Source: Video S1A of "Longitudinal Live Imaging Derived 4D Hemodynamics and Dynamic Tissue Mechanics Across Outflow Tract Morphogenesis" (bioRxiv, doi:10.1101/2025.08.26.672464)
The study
The authors image the hearts of the same living chick embryos (white Leghorn, cultured outside the shell) by high-frequency ultrasound on days 4, 5 and 6 (stages HH21, HH24, HH27). From the images they build moving models of the cardiac outflow tract, the passage from the ventricles to the great vessels, and simulate blood flow and wall mechanics.

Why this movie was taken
It shows the youngest stage, day 4 (HH21), in an unperturbed embryo. It is a single B-mode ultrasound view; grey level is echo strength, with no dye or fluorescent marker. Imaging was at 130 frames per second, and many beats were normally averaged into one cardiac cycle; whether this clip is averaged, and its playback speed, are not stated. The cyan and magenta asterisks are not explained in the available text; they probably mark the proximal and distal outflow tract cushion regions, but which is which is unsure. Scale bar 1 mm; no clock.

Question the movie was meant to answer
How do the proximal and distal cushion regions of the outflow tract move during the heartbeat at this stage, and how does their timing compare?

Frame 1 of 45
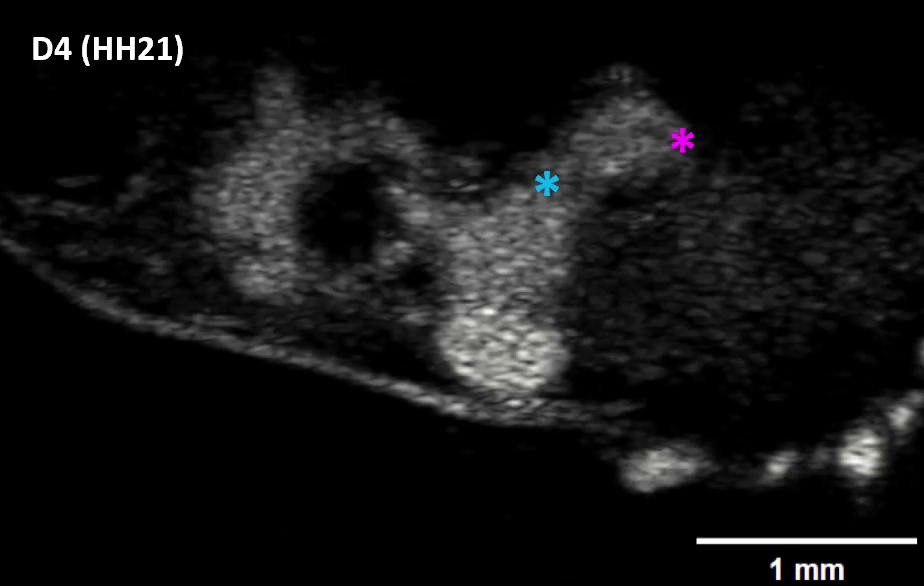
The outflow tract of a day-4 chick heart is still a single undivided tube, carrying all of the blood from the ventricle to the aortic sac and pharyngeal arch arteries. From other work just before this stage, its wall is a contractile myocardial sleeve around soft, matrix-rich cushions, lined by endocardium, with no valve leaflets. Ventricular ejection pushes the cushions apart, then the contracting sleeve presses them together from the proximal to the distal end, which limits backflow (PMC3402486). The cushions also remodel under this load, later contributing to the valves and septum, so the experiment asks how the two marked regions move and in what order.

Companion movies of the study use magenta for the proximal outflow tract and cyan for the distal one, so the magenta asterisk probably marks the ventricular end and the cyan one the end toward the aortic sac. An echogenic, speckled band runs past both, broader beside the proximal mark and narrower at the distal one. It is probably the tract in long section, leading toward the speckled arch vessels around the dark oval. The speckle could come from tissue or from blood, since nucleated avian red cells scatter high-frequency ultrasound strongly, whereas cushion matrix is often echo-poor. A single frame doesn't settle lumen against cushion or the cardiac phase; motion should help.

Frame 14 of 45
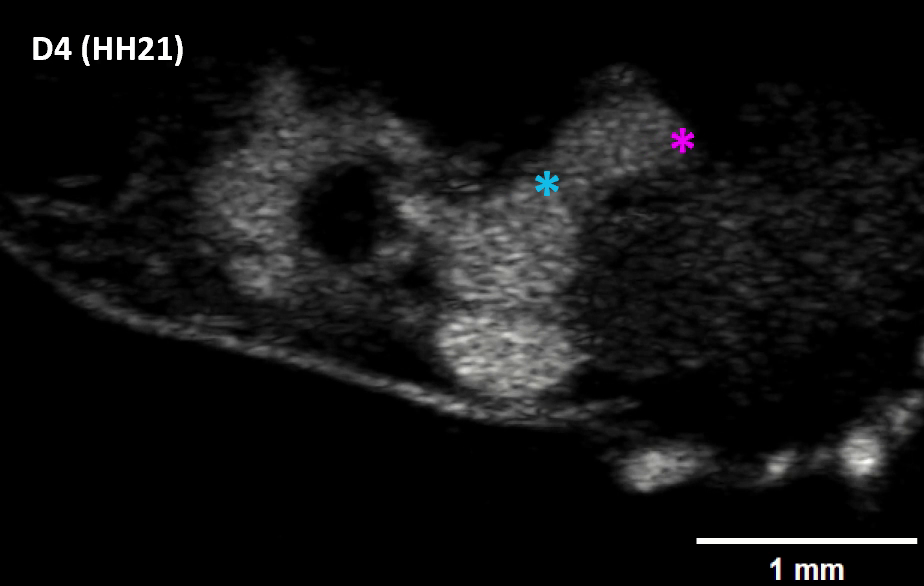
The outflow tract is already open, and its distal neck widens, probably as blood is ejected through it. The speckled path at the distal (cyan) neck broadens by a little under 0.1 mm and becomes more continuous, while the limb beside the proximal (magenta) region hardly changes, at about 0.3 mm wide. The column leading away from the neck and the bright rounded region at its far end also widen slightly.

The speckle inside the band is rearranged while its borders shift only modestly, which favours blood in the lumen over solid cushion. If so, the soft cushions are probably being pressed aside as the myocardial sleeve yields, though their own edges are not resolved. Tissue sliding through the imaging plane could look similar.

The bright rounded region swells rather than empties, so it isn't behaving like the chamber driving ejection at this moment. One image is held through frame 13, so the early stillness is not a pause of the heart and all of this change arrives in the last step.

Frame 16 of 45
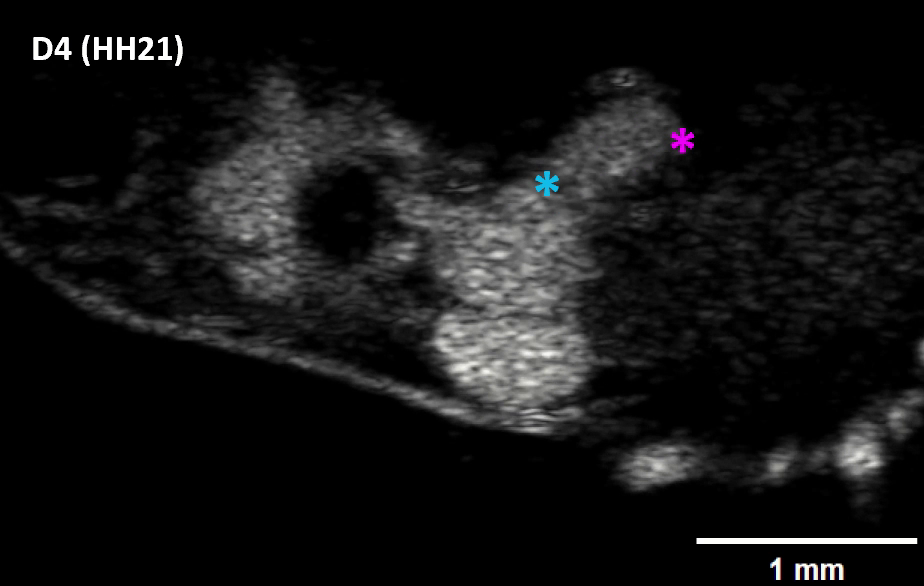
Blood is probably still moving along the tract, from the proximal (magenta) limb past the distal (cyan) neck and into the column beyond. The two ends now change in opposite directions: the limb beside the proximal region becomes slightly slimmer, while the distal neck stays open and the column widens slightly. The rounded region swells and brightens against the adjacent membrane. The earlier widening therefore no longer applies equally to both marked regions.

At the bend of the narrowing limb, a dark gap now separates the speckled core from a thin outer echo. That fits an echo-poor cushion between lumen and wall, thickening inward as the lumen shrinks, and supports reading the speckle as blood.

The proximal cushions are therefore probably starting to close while the distal ones are still held apart, as expected if contraction travels from the ventricle outward. The slimming is only about 0.03 mm, and two frame steps in one plane can't exclude the limb tilting out of the section. Flow direction itself isn't measured.

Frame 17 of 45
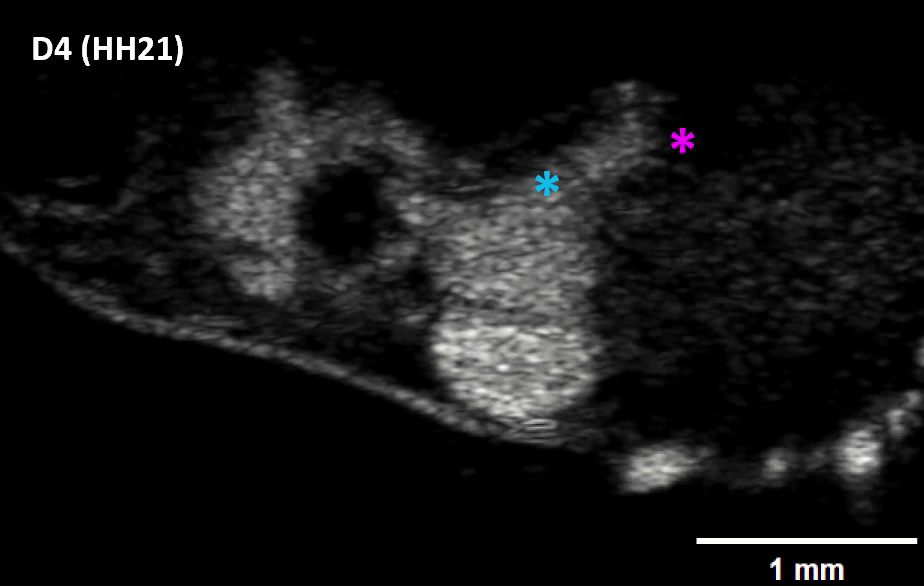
The limb beside the proximal asterisk is now closing quickly. In one frame step its blood core there falls from about 0.27 to 0.12 mm and draws back from the asterisk, while the middle of the limb is still about 0.2 mm wide. The outer wall moves inward by roughly 0.07 mm at the same time, which supports a shortening sleeve squeezing the cushions together and expelling blood, although their facing surfaces still aren't resolved.

The distal neck also begins to narrow and dim, after staying open while the limb first slimmed. In this plane the proximal region therefore leads and the distal region follows, as a contraction travelling along the tube would produce.

The column and rounded region widen further, and the waist between them fills out, so they are still receiving blood. The straight brightness step between them may be an imaging effect rather than a wall. The rounded region, about 0.7 mm across, could be an atrium refilling from the veins while the ventricle empties, rather than part of the tract's outlet.

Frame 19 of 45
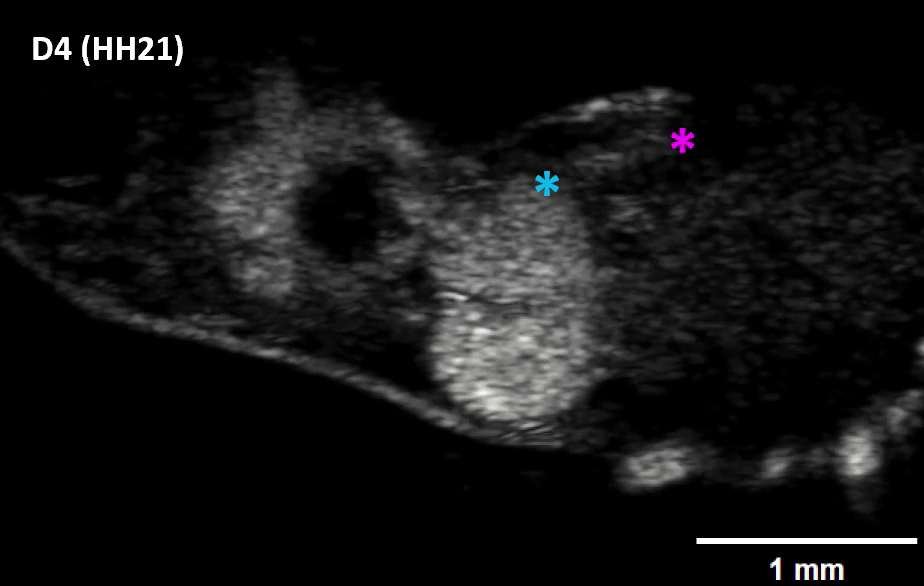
The limb between the two asterisks has now nearly emptied and is holding almost closed, probably with its cushions pressed together by the contracted sleeve. Most of the collapse comes in the first frame step and little of the lumen changes in the second.

The limb's outer wall takes part: it moves inward by about 0.08 mm in the first step, then eases back by roughly half that in the second while the lumen stays shut. It shows as an arched echo above a dark layer of at least 0.1 mm, which supports echo-poor cushion filling the rest of the space the blood gives up and keeping the lumen closed as the wall relaxes a little. The limb turning out of plane could contribute, and the wall's extra brightness may reflect its angle to the beam.

Toward the distal asterisk, the blood pool now tapers to a blunt tip, barely connected to the limb, so closure has probably spread there from the proximal side. The large pool stays full but no longer clearly widens. A thin line at its waist could be a wall fold between chambers or a reflection.

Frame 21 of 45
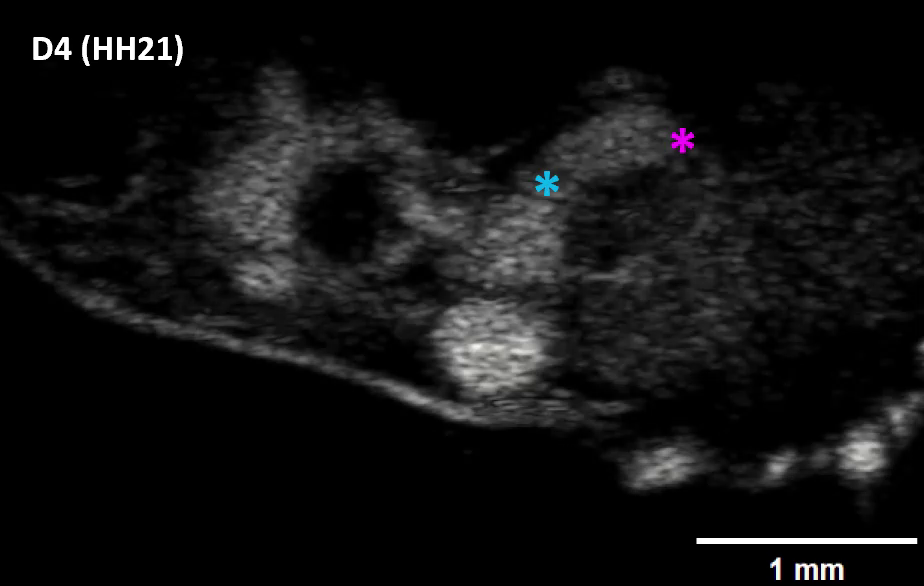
The outflow tract reopens abruptly while the rounded region shrinks and speckle appears beside it, probably as an atrium contracts, blood enters the neighbouring ventricle, and the cushions are forced apart. The limb stays nearly shut through the first frame step with the pool still full. In the next, speckle refills the limb from the distal asterisk to the proximal one, and the rounded region narrows from about 0.75 to 0.5 mm. The strong arched wall echo and dark layer give way to a thicker blood core as the wall bulges outward by about 0.1 mm.

Diffuse speckle spreads at the same step through the previously darker tissue beside the column, below the limb. Blood filling a ventricle there would explain it, though no chamber wall encloses it and motion through the plane or altered sound transmission could do the same.

A dark constriction now separates the column from the rounded region, so these may be two compartments rather than one. Both marked regions open within one step, so their order is unresolved, and atrial emptying can't be separated in time from ejection.

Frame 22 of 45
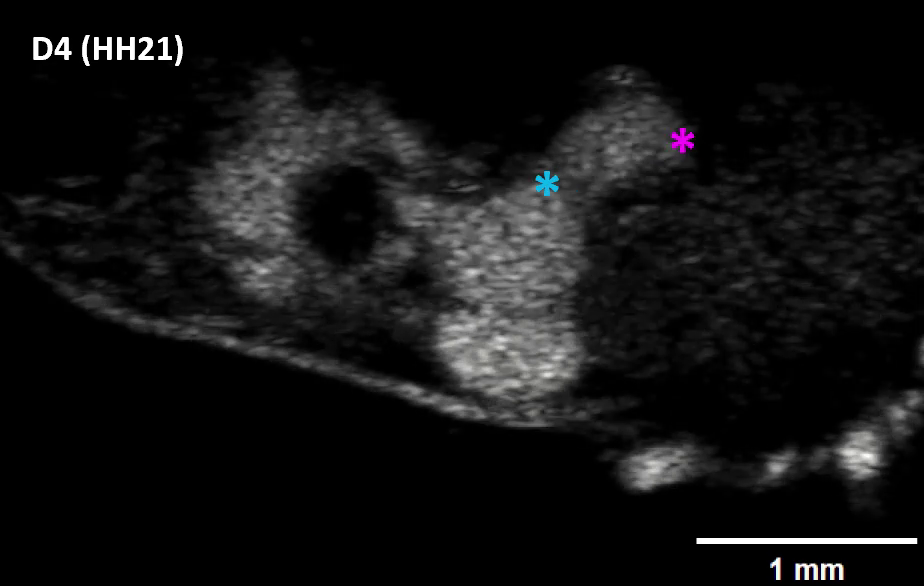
The rounded region, probably an atrium, expands again while the tract stays open, so it has probably already begun to refill as the ventricle ejects. The dark constriction between the column and the rounded region gives way to continuous speckle, the column broadens toward the distal asterisk, and the rounded region regains about 0.15 mm in width. The diffuse speckle beside them fades, as a ventricle giving up its blood might.

The limb between the asterisks doesn't empty to supply this. Its blood core pushes outward at the bend and fills most of the dark gap beneath the outer echo, as if the cushion there were pressed thinner. Much of the pool's new blood therefore probably comes from the veins, outside this plane, although a shift in the section could contribute.

An open limb beside a growing pool resembles frames 14 to 16. Even the fine blood speckle partly matches frame 15, and moving blood should reshuffle that pattern between beats, so this may be the same recorded beat shown again. Neither marked region has started closing.

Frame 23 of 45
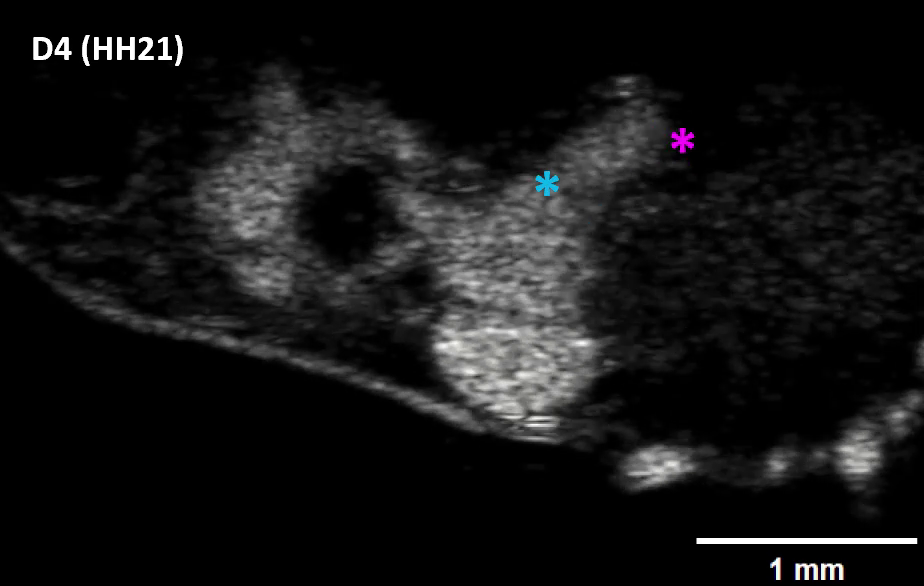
The limb beside the proximal asterisk has begun to close again while the large pool keeps filling, so the proximal-first order of frames 14 to 16 is shown again. The limb's blood core slims and draws back about 0.1 mm from the asterisk, and the dark gap reappears between it and the outer echo at the bend. The outer wall also edges inward, by about 0.05 mm, so the sleeve is probably shortening there and the echo-poor cushion moving inward as the lumen loses pressure.

The distal neck stays broad and continuous with the pool. The rounded region widens from about 0.65 to 0.75 mm and presses closer to the membrane below. Some blood squeezed from the limb probably passes on through this open neck, but the pool gains more area than the limb loses, so venous inflow or motion through the plane probably contributes.

If this is the same recorded beat replayed, the repeat adds no independent evidence against a tilt of the limb. It does show the early part of closure at a slightly different moment, with the same end leading.

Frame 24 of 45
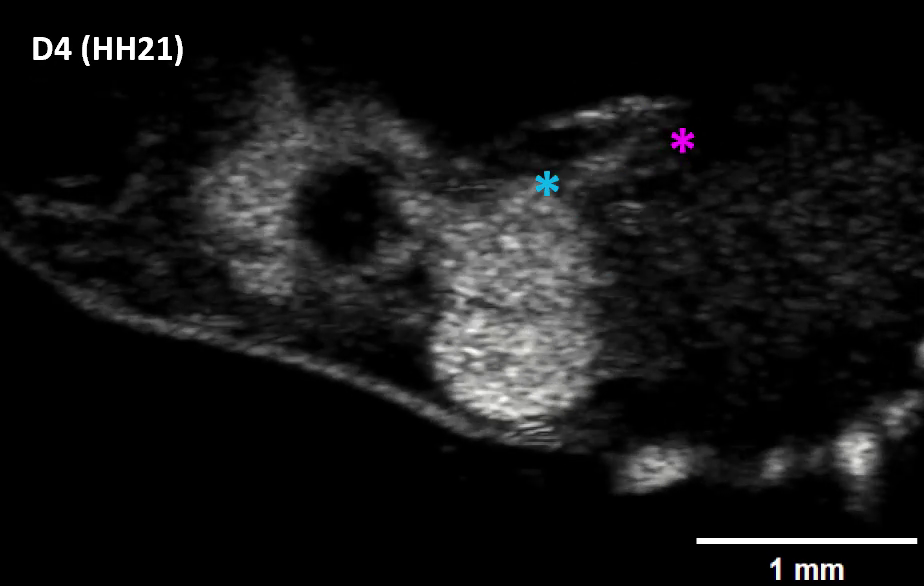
The limb between the two asterisks now collapses, completing the closure that began beside the proximal one. Its broad blood core shrinks within one frame step to a faint strand, probably because the contracting sleeve drives the cushions together. The arched outer wall echo returns, pulled inward by roughly 0.05 to 0.1 mm and separated from the strand by a dark layer about 0.1 to 0.15 mm thick. This is nearly the same closed state as at frame 19, supporting wall shortening together with echo-poor cushion that thickens as the lumen empties.

The distal neck also narrows now, and the pool's shoulder beneath it tapers to a blunt tip. The proximal region again leads by about one frame step, though blood still reaches the distal asterisk.

The rounded region widens by only about 0.03 mm, much less than the blood area the limb loses. Most of that blood therefore probably left through the distal neck toward the arch vessels before it shut, or moved through the plane, and little need have gone back to the ventricle. The limb turning out of section remains possible.

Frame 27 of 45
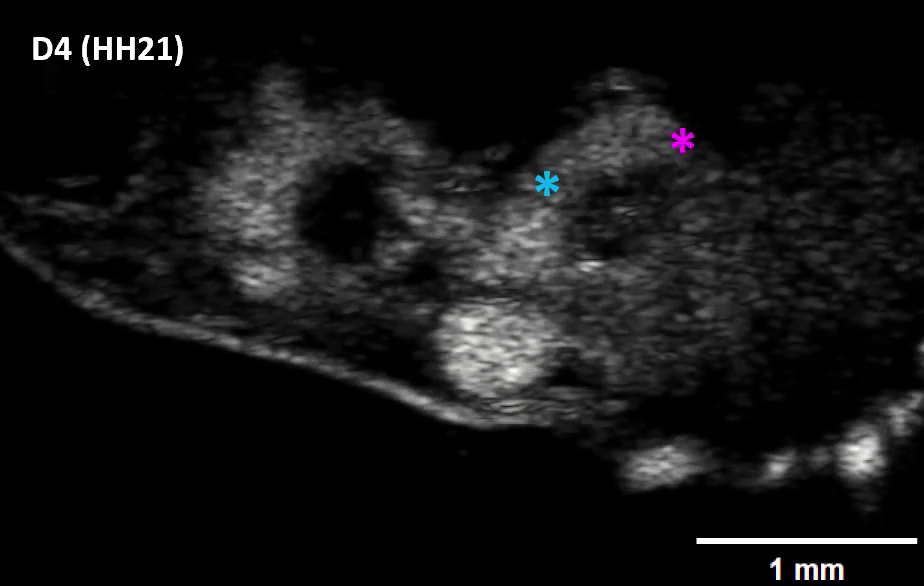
The tract stays shut for two frame steps and then reopens within one, while the rounded region shrinks again. Through frame 26 a faint strand of blood persists beneath the arched wall echo, so the sleeve probably holds the cushions together. At frame 27 speckle fills the limb from the distal to the proximal asterisk, and the bend bulges outward as the dark cushion layer thins. The rounded region narrows from about 0.75 to 0.55 mm and pulls away from the membrane.

This is the opening of frame 21 shown again after a closed phase of the same length. If one recorded beat is being replayed, the repeat doesn't test whether the sequence is typical. Opening order remains unresolved.

The diffuse speckle beside the shrinking pool returns, denser and more widespread than at frame 21. If this is blood entering the neighbouring ventricle, the rounded region is probably an atrium, which fits its filling while the tract is open. The ventricle then seems to be receiving blood in the same step as the tract opens. Wall motion or altered sound transmission could produce the speckle too.

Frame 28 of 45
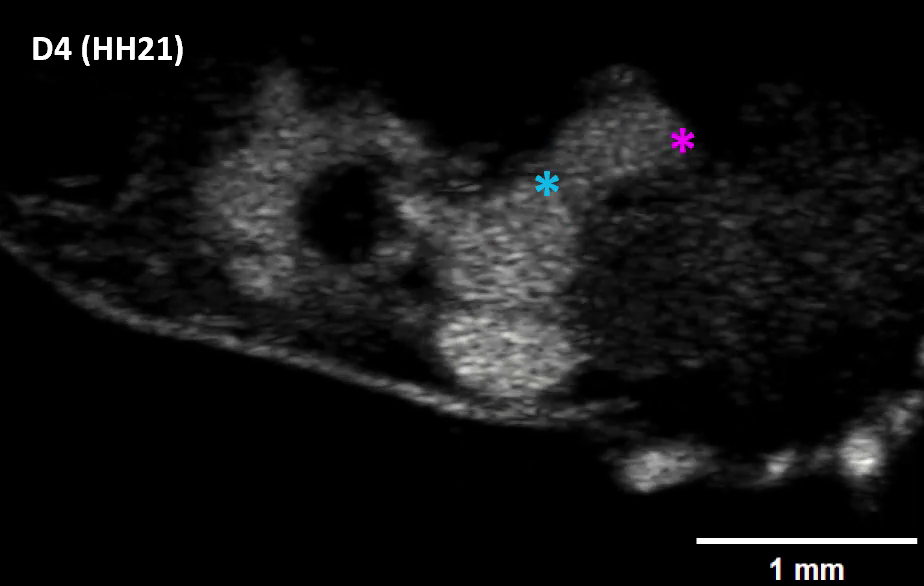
The rounded region, probably an atrium, refills within one frame step while the tract stays open, as at frame 22. It regains width, from about 0.55 to 0.65 mm, the dark constriction above it fills with speckle, and the column broadens toward the distal asterisk. The limb keeps its blood and bulges slightly more at the bend, with a sharper inner border, so its cushions are probably still pressed aside and it isn't the pool's supply. Neither marked region has begun to close.

This frame repeats frame 14 down to the individual blood speckles. Circulating blood can't restore that pattern, so the clip is replaying one stored sequence, and its successive 'beats' are views of the same motion rather than independent heartbeats.

The diffuse speckle beside the pool fades as the pool refills. That opposite behaviour fits a neighbouring ventricle that receives blood from a contracting atrium, then ejects as the atrium refills. However, no chamber wall encloses the speckle, and motion through the plane could produce the same alternation. The tract also opened in the same step as the pool shrank, so atrial contraction and ventricular ejection are not separated here.

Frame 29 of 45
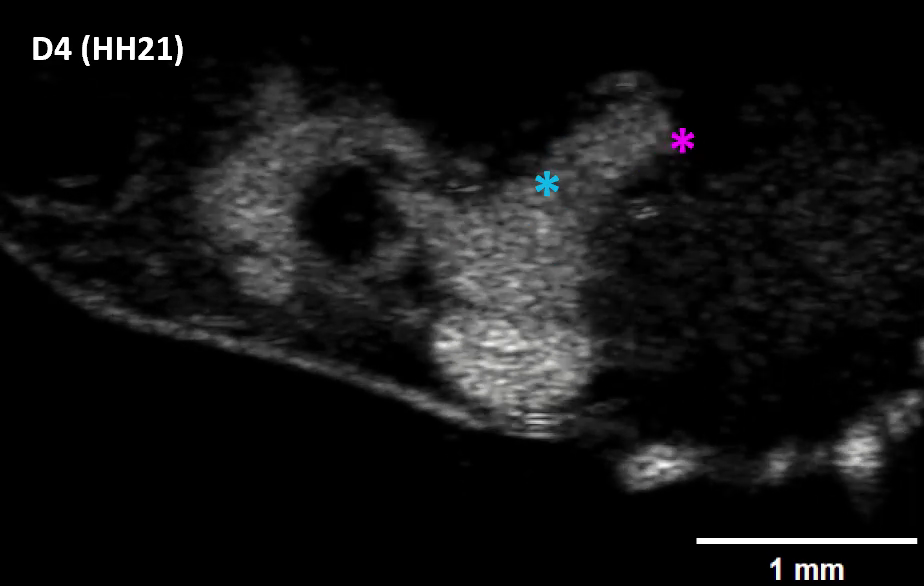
The limb beside the proximal asterisk starts to close, again ahead of the distal neck, probably as the myocardial sleeve shortens there and the cushions move inward. Its blood core slims and draws back about 0.1 mm from the asterisk, and the dark, probably cushion-filled gap returns beneath the outer echo. The neck stays broad and continuous with the pool, which keeps filling: the rounded region widens by about 0.1 mm and swells down against the membrane.

Closure starts two frame steps after opening, as at frame 23, and the two openings were six steps apart. Since the clip replays one recorded sequence, this spacing gives the sampling of a beat and says nothing about how regular the heart is. If the heart beats roughly 2 to 2.5 times per second (about 2.5 at the slightly younger HH18, PMC3402486), each step spans some 60 to 80 ms, too coarse to time the proximal lead closely from neighbouring frames.

The diffuse speckle beside the pool fades further, as a ventricle emptying while the atrium fills might, but tissue motion or altered sound transmission could do this too.

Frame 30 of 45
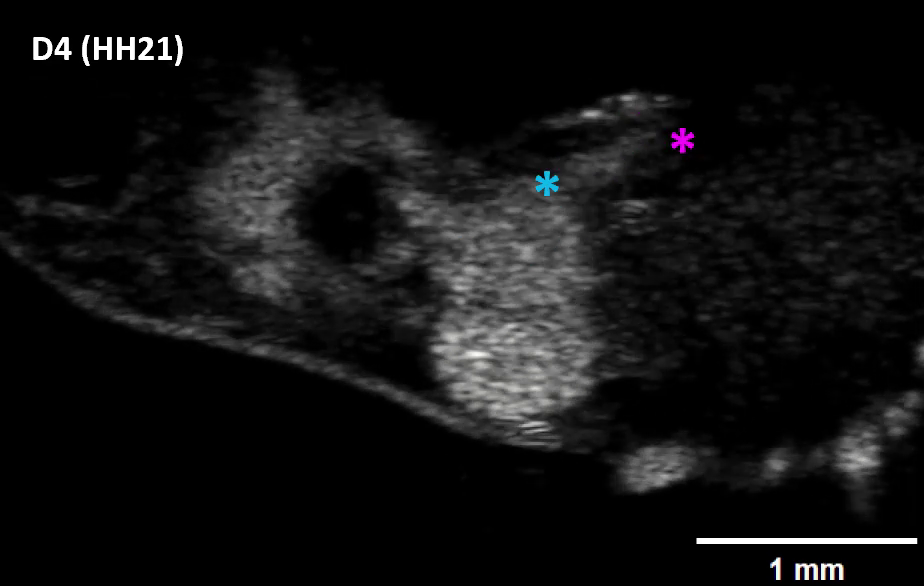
The proximal part of the limb now closes, probably as the contracting sleeve presses the cushions together and clears the lumen. Within one step its blood core beside the proximal asterisk falls to a faint strand, the arched wall echo returns, and a dark layer about 0.1 mm thick, probably cushion, lies between them. The outer wall moves inward by about 0.1 mm, so muscle shortening and cushion together take over the space the blood gives up.

The distal neck, still broad at frame 29, now narrows and dims to about a third of its width, though blood still bridges it to the limb. The proximal region therefore leads by about one step again. In a replayed clip this agreement is not a fresh test, but this frame shows an intermediate moment, with the proximal part shut and the distal part still closing.

The large pool widens by only about 0.02 mm, but its waist fills and its floor bulges toward the membrane, as a chamber near the end of filling might. Limb blood probably escaped through the neck while it was open. The speckled arc around the neighbouring dark oval, probably the arch vessels, also dims, perhaps from run-off of blood or from motion through the plane.

